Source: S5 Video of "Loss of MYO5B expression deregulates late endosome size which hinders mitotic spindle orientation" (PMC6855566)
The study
The authors knock out MYO5B, which encodes the recycling endosome-associated motor protein myosin Vb, in human intestinal epithelial Caco2 cells by CRISPR-Cas9. They compare mitosis in knockout and wild-type cells, and in knockout cells with and without a large vacuole (diameter over 1 µm).

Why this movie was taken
It is one of the live recordings of knockout cells that contain a vacuole; the label reads "MYO5B-/- vacuole(+)". β-tubulin-GFP (green) marks microtubules, including the mitotic spindle; histone2B-mCherry (red) marks chromosomes. According to the caption, a white circle marks the vacuole and a red dot marks the spindle pole; these are added annotations and are not visible in the first and last frames. Single panel, x-y view, laser scanning confocal, 40× oil objective. The methods give one image every 6 to 8 min; the printed clock runs from 0:00:00 to about 4:40:00 (h:min:s). Scale bar 2 µm.

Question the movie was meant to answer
Where is the spindle pole relative to the vacuole at the onset and at the end of metaphase, and does the distance between them change?

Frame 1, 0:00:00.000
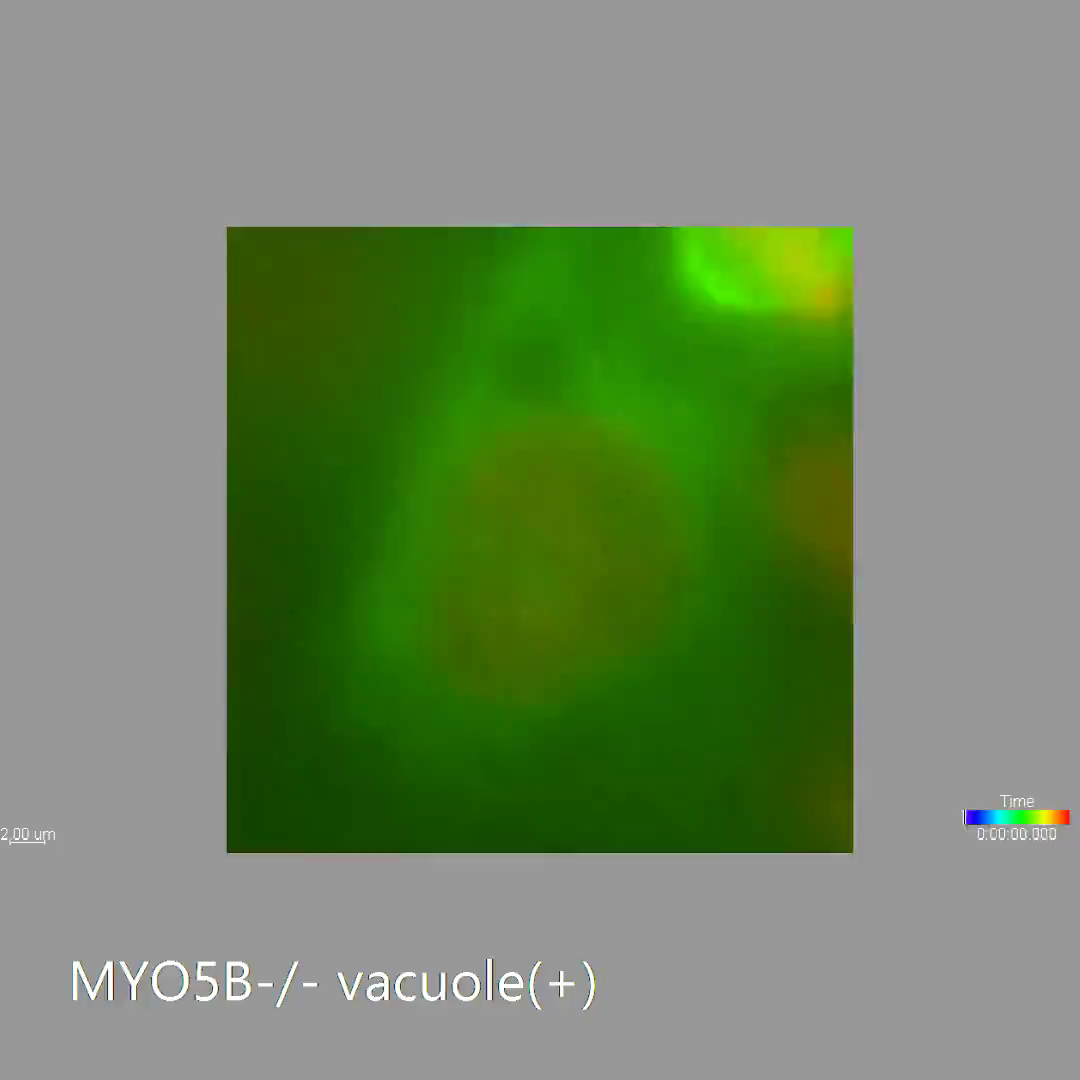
This Caco2 cell, an intestinal epithelial cell lacking myosin Vb, is still in interphase. Histone2B-mCherry is spread evenly through one large, smooth-edged nucleus without condensed chromosomes, and β-tubulin-GFP fills the cytoplasm around it without a spindle or distinct poles. Single microtubules are not resolved, so the tubulin signal combines polymer and free subunits.

Myosin Vb normally moves or tethers Rab11-positive recycling endosomes along actin, helping return membrane proteins to the apical surface. In other work, its loss disrupts this traffic and leaves some enterocytes with large vacuoles or microvillus inclusions. Here a round, tubulin-poor area a few micrometres across sits against one side of the nucleus; it is probably the vacuole, although no membrane marker confirms that.

When the cell enters mitosis, its duplicated centrosomes should separate and build a bipolar spindle, which cortical dynein and astral microtubules usually position. A large, persistent vacuole could obstruct the spindle, displace it, or hold a pole nearby. The movie therefore tests where a pole lies relative to the vacuole as metaphase begins and ends. No pole is identifiable yet, so this frame gives only the starting position of the likely vacuole. A neighbour at the edge of the field is probably already in mitosis: its histone2B-mCherry is compact and far brighter than the target's nucleus, and it sits beside a tubulin-rich cap.

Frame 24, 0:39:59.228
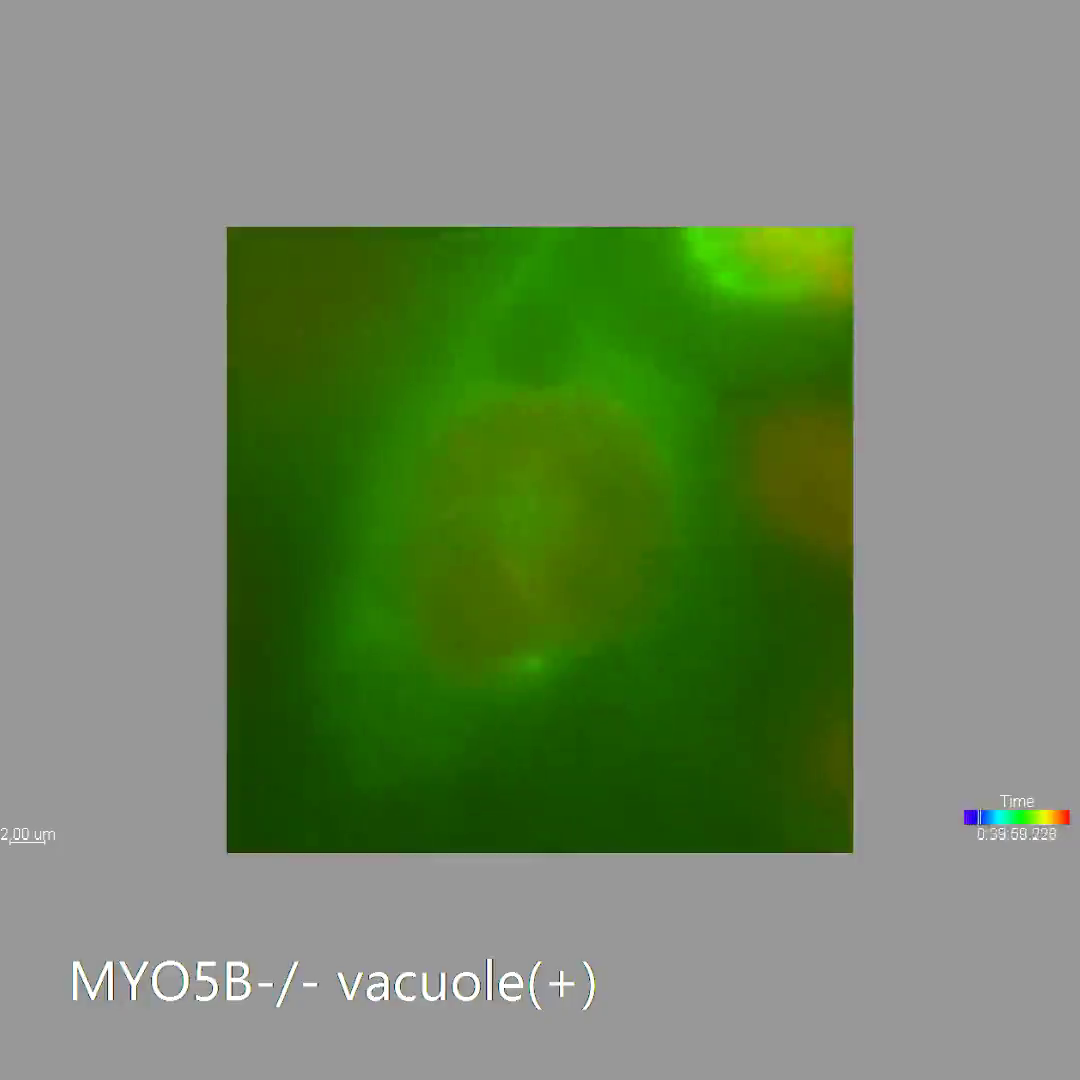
The cell is probably approaching mitosis and maturing its centrosomes. A compact β-tubulin-GFP focus emerges at the nuclear edge opposite the vacuole, faint at about 32 min and distinct by 40 min. In other cells, PLK1 activity in late G2 and prophase recruits pericentrin and γ-tubulin to centrosomes, increasing microtubule nucleation, while dynein holds them against the nuclear envelope. The focus may instead be a centrosome that moved into the focal plane, and its partner cannot be identified.

A shallow crease extends from the focus into the nuclear area, perhaps where microtubules press on the envelope. Histone2B-mCherry still fills one bounded nucleus without resolved condensed chromosomes, so the envelope has probably not broken down.

The authors' circle now supports the earlier identification of the vacuole, which persists beside the nucleus. The candidate pole therefore begins roughly a nuclear length away from it, but this is a premitotic position, not yet the metaphase measurement.

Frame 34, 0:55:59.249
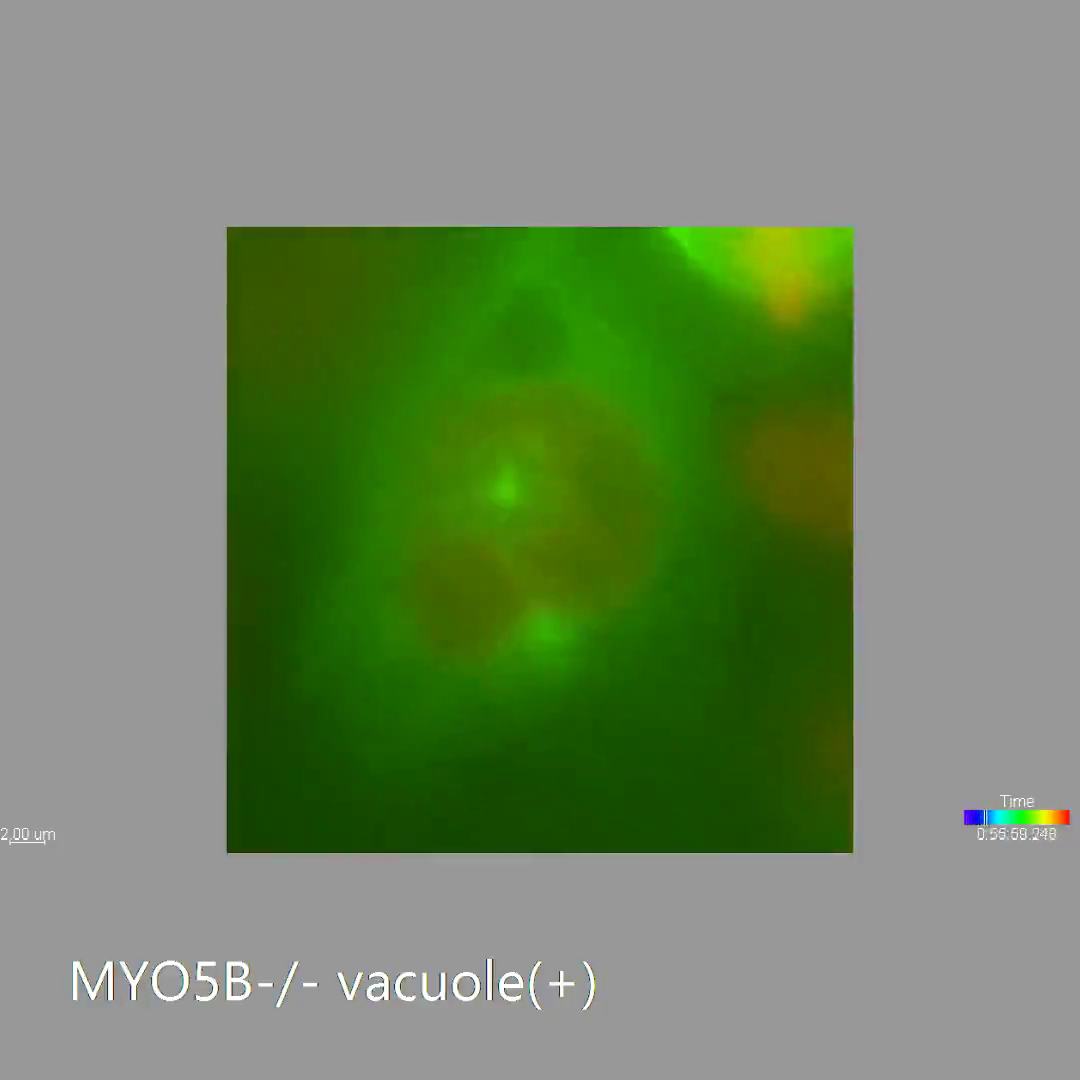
The cell now appears to be in prophase, with two microtubule-organising centres. A second β-tubulin-GFP focus, only a diffuse patch at 48 min, becomes sharp and bright by 56 min over the nucleus, on the vacuole side of the first. It is probably the partner centrosome, lying against the upper or lower nuclear surface. Its brightening could reflect increased nucleation, movement into the focal plane, or both, so its separation from the first was not directly seen. In other cells, the kinesin Eg5 and nuclear-envelope dynein drive this separation.

The first focus broadens and moves into a deepening notch, leaving the nucleus lobed. This strengthens the idea that microtubules deform the envelope, as dynein does before breakdown elsewhere. Histone2B-mCherry remains bounded, with no resolved chromosomes.

The vacuole persists. The new focus is the nearer future pole, but remains several micrometres away, with no sign of attachment to the vacuole.

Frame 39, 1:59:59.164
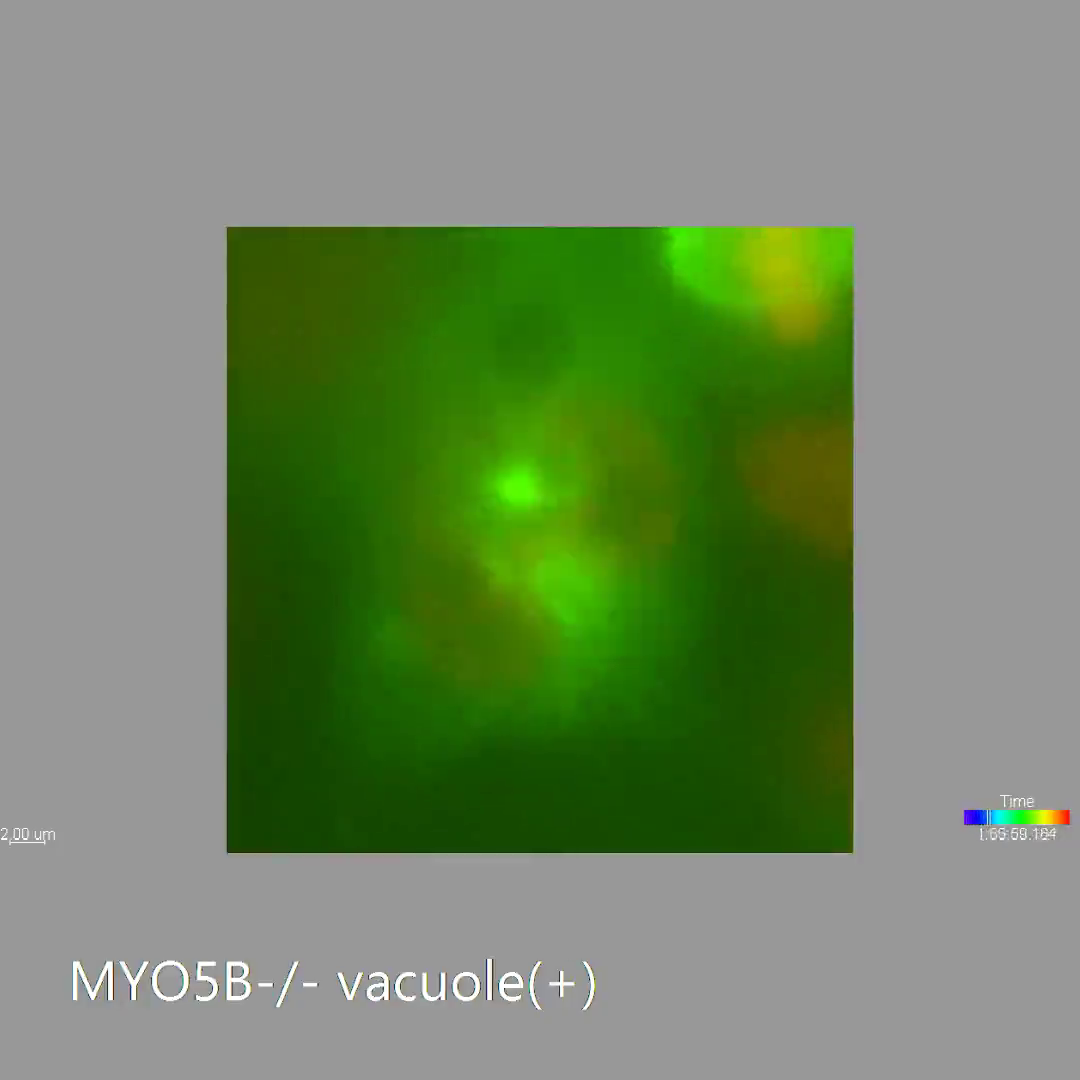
The cell is probably passing from prophase into prometaphase: its nuclear envelope seems to be breaking down, letting microtubules enter the chromosome region. The smooth nuclear outline is lost, and histone2B-mCherry has turned patchy across the nuclear area, consistent with condensing chromosomes, while β-tubulin-GFP spreads through its middle and overlaps the chromatin. Deeper folding of an intact envelope could look similar, and individual chromosomes remain unresolved.

Both microtubule-organising centres remain active. The vacuole-side centre brightens strongly, consistent with increased nucleation, though focus may contribute. The far centre broadens and moves inward from the nuclear notch, so the projected distance between centres shrinks slightly, from about 8.5 to 7–8 µm. Envelope loss may have released it, or the axis may have tilted. The time bar barely advances, so this was probably one 8-minute step ending near 1:04, not an hour's delay.

The vacuole persists, and the nearer centre stays roughly 8–9 µm away (centre to centre). It is therefore neither captured nor visibly displaced, but without an aligned metaphase plate this is still a pre-metaphase distance.

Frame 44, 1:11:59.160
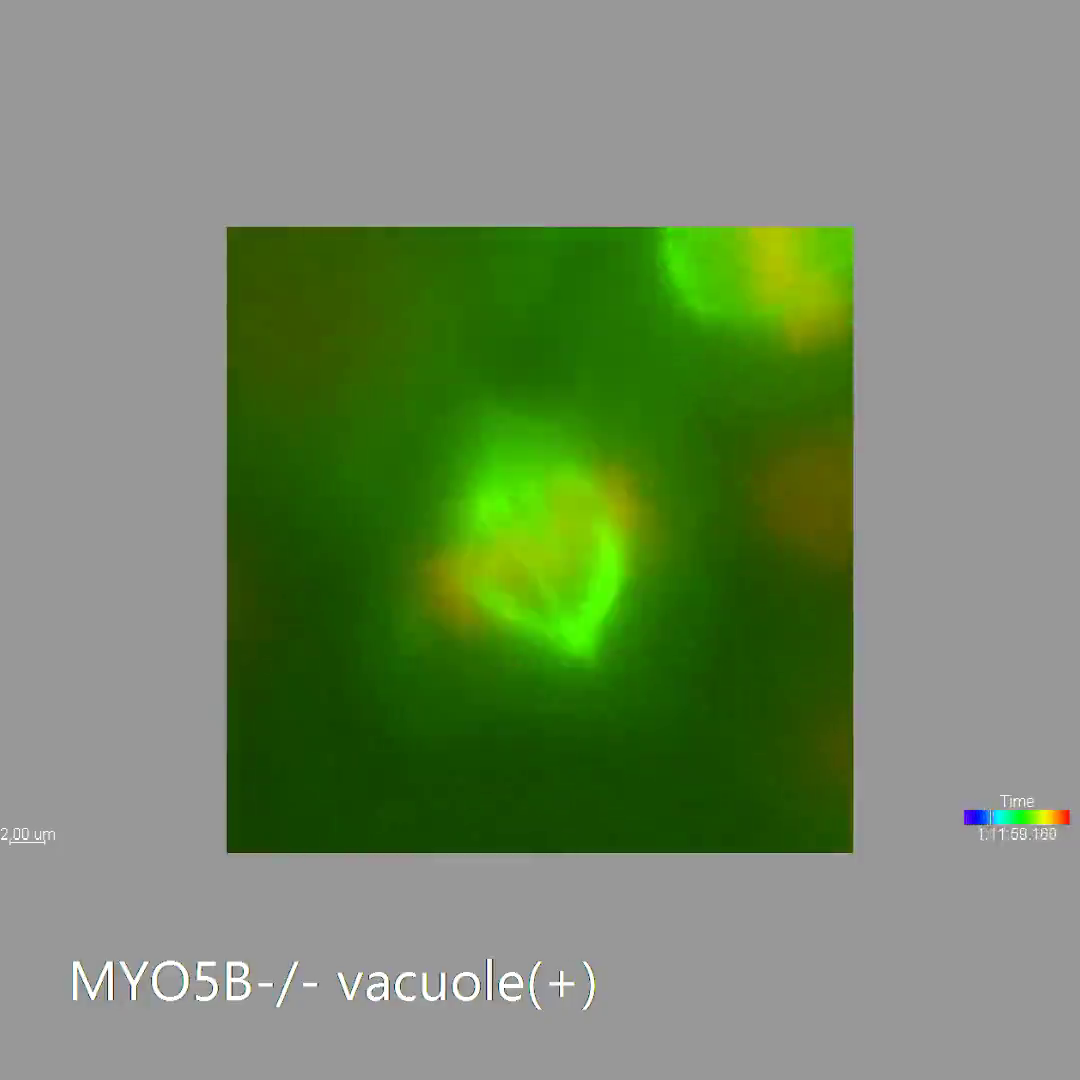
The cell has built a bipolar spindle and is bringing its chromosomes to the equator, placing it in late prometaphase or at metaphase onset. Histone2B-mCherry now forms a band across the middle, roughly perpendicular to the spindle axis, with both ends extending beyond the microtubules. β-tubulin-GFP forms thick bundles, probably including kinetochore fibres, that converge on a sharp pole away from the vacuole. The cytoplasm dims, consistent with tubulin moving into the spindle. This clearly establishes that the envelope has broken down. The clock also shows that the previous frame was 1:03:59, so this took one 8-minute step.

The spindle is now about 12.5 µm from end to end; in other cells, Eg5 sliding and kinetochore-fibre growth lengthen the spindle. The vacuole-facing pole is blurred, probably tilted out of focus, but its end lies roughly 4–5 µm from the faint vacuole's centre. The axis misses the vacuole by about 25°, so the pole has come nearer mainly because the spindle grew, with no sign yet that it is aimed at the vacuole.

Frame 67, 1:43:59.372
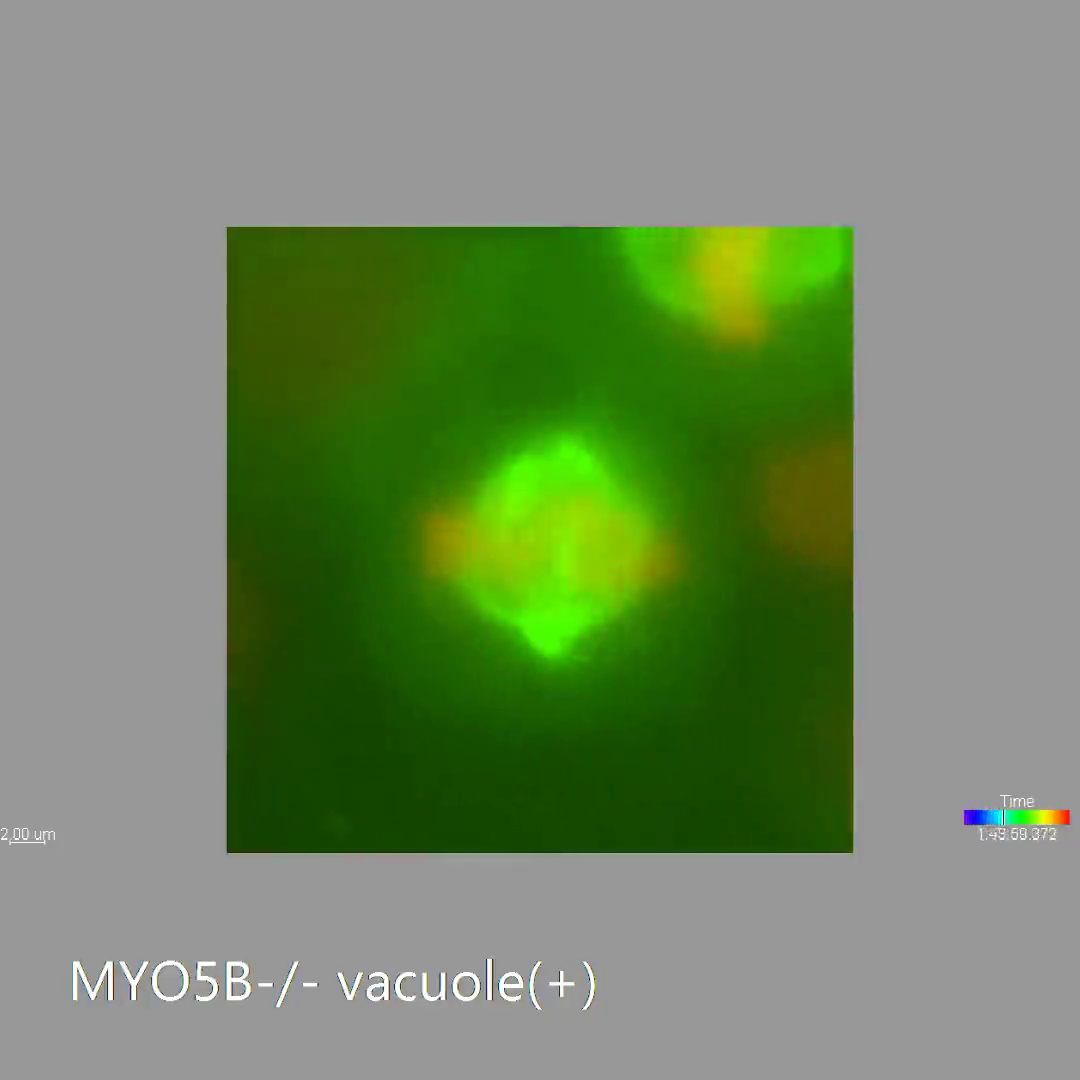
The cell is holding a metaphase spindle and turning it past the vacuole. The histone2B-mCherry plate rotates about 30° in one direction between 1:12 and 1:44, half of it by 1:20 and most of the rest after 1:28. This brings the spindle axis into line with the vacuole between 1:28 and 1:36, then slightly beyond it. Both β-tubulin-GFP poles come into focus, so the spindle probably also levelled.

From 1:20 to 1:36 the authors' marks, held in one place, put the pole on the vacuole's border and 3 µm from the circle's centre. Judged from the faint tubulin-poor patch itself, the spindle tip comes within about 4 µm of the vacuole's centre at 1:36 and is about 5 µm away by 1:44. Spindle length stays near 12–13 µm, so the pole nears and then slides past the vacuole by rotation. Cortical dynein pulling on astral microtubules could turn the spindle; a brief pass close to the vacuole does not show that it blocks or holds the pole.

Sister chromatids have not separated by 1:44, so the checkpoint may remain unsatisfied, though wild-type timing is needed to call this a delay. The bright neighbour also shows a chromosome band between tubulin-rich halves, supporting mitosis there.

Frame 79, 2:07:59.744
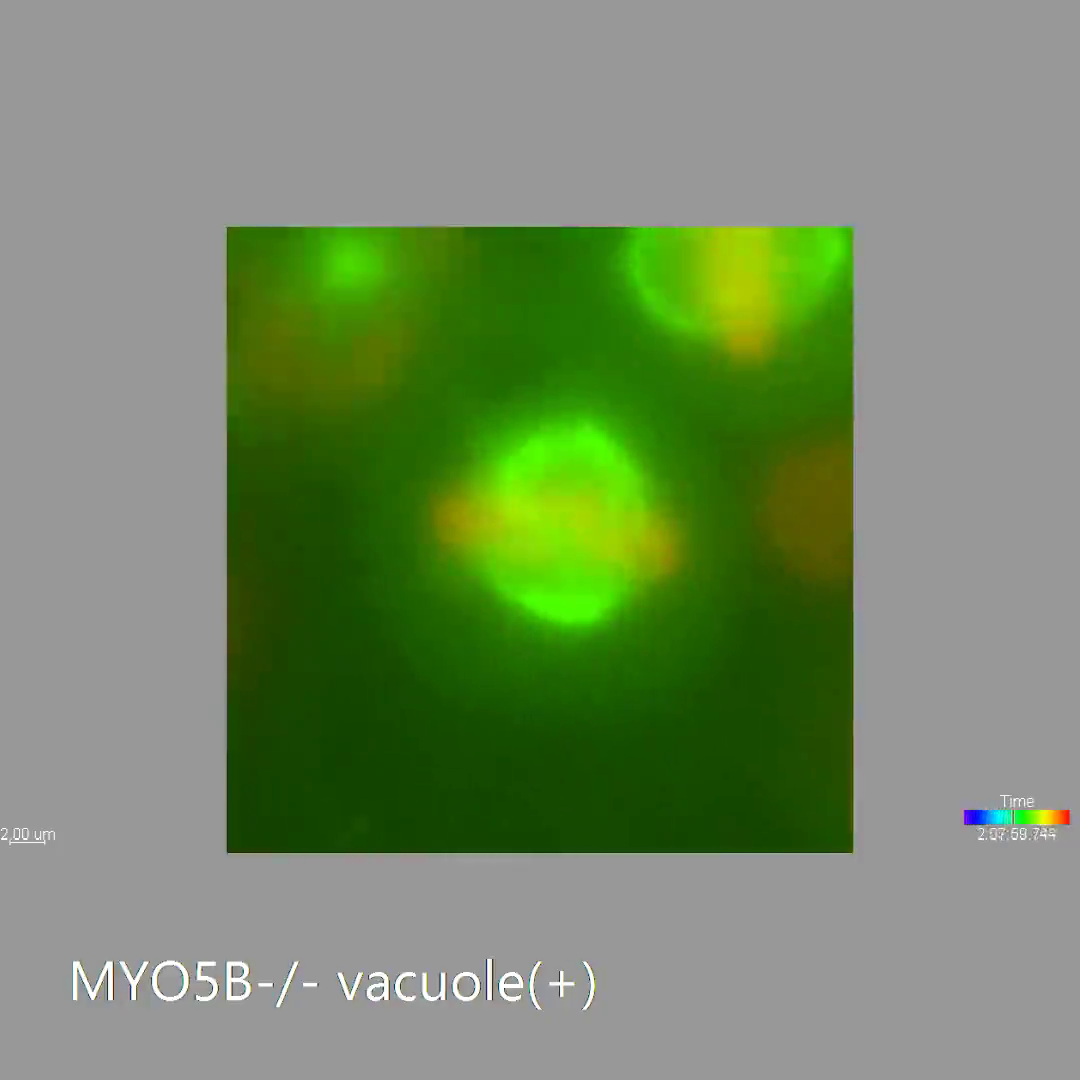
The cell remains in metaphase, and its spindle rocks only slightly in the image plane. The histone2B-mCherry plate stays single, so there is no sign of anaphase about 56 minutes after the plate first appeared. Unattached or poorly tensioned kinetochores could be keeping the checkpoint active, but individual attachments are not resolved.

The β-tubulin-GFP spindle becomes blunter by 1:52, tilts modestly in the image plane by 2:00, then shifts bodily by up to about 1 µm toward the vacuole side by 2:08. The distant nucleus barely moves, which argues against simple stage drift. Unequal cortical dynein pulling could do this, though cell movement or a focus change remains possible. End-to-end length falls only slightly, perhaps through tilt.

The tubulin-poor patch that marks the likely vacuole is fading but stays in nearly the same place, and the spindle tip lies about 5 µm from its centre, slightly farther by 2:08 as the tip moves sideways. The pole therefore stays on the vacuole side without pressing against it, with no evidence of attachment. The bright neighbour also remains in metaphase, while another neighbour shows a new tubulin focus beside its nucleus, probably a centrosome maturing or entering focus.

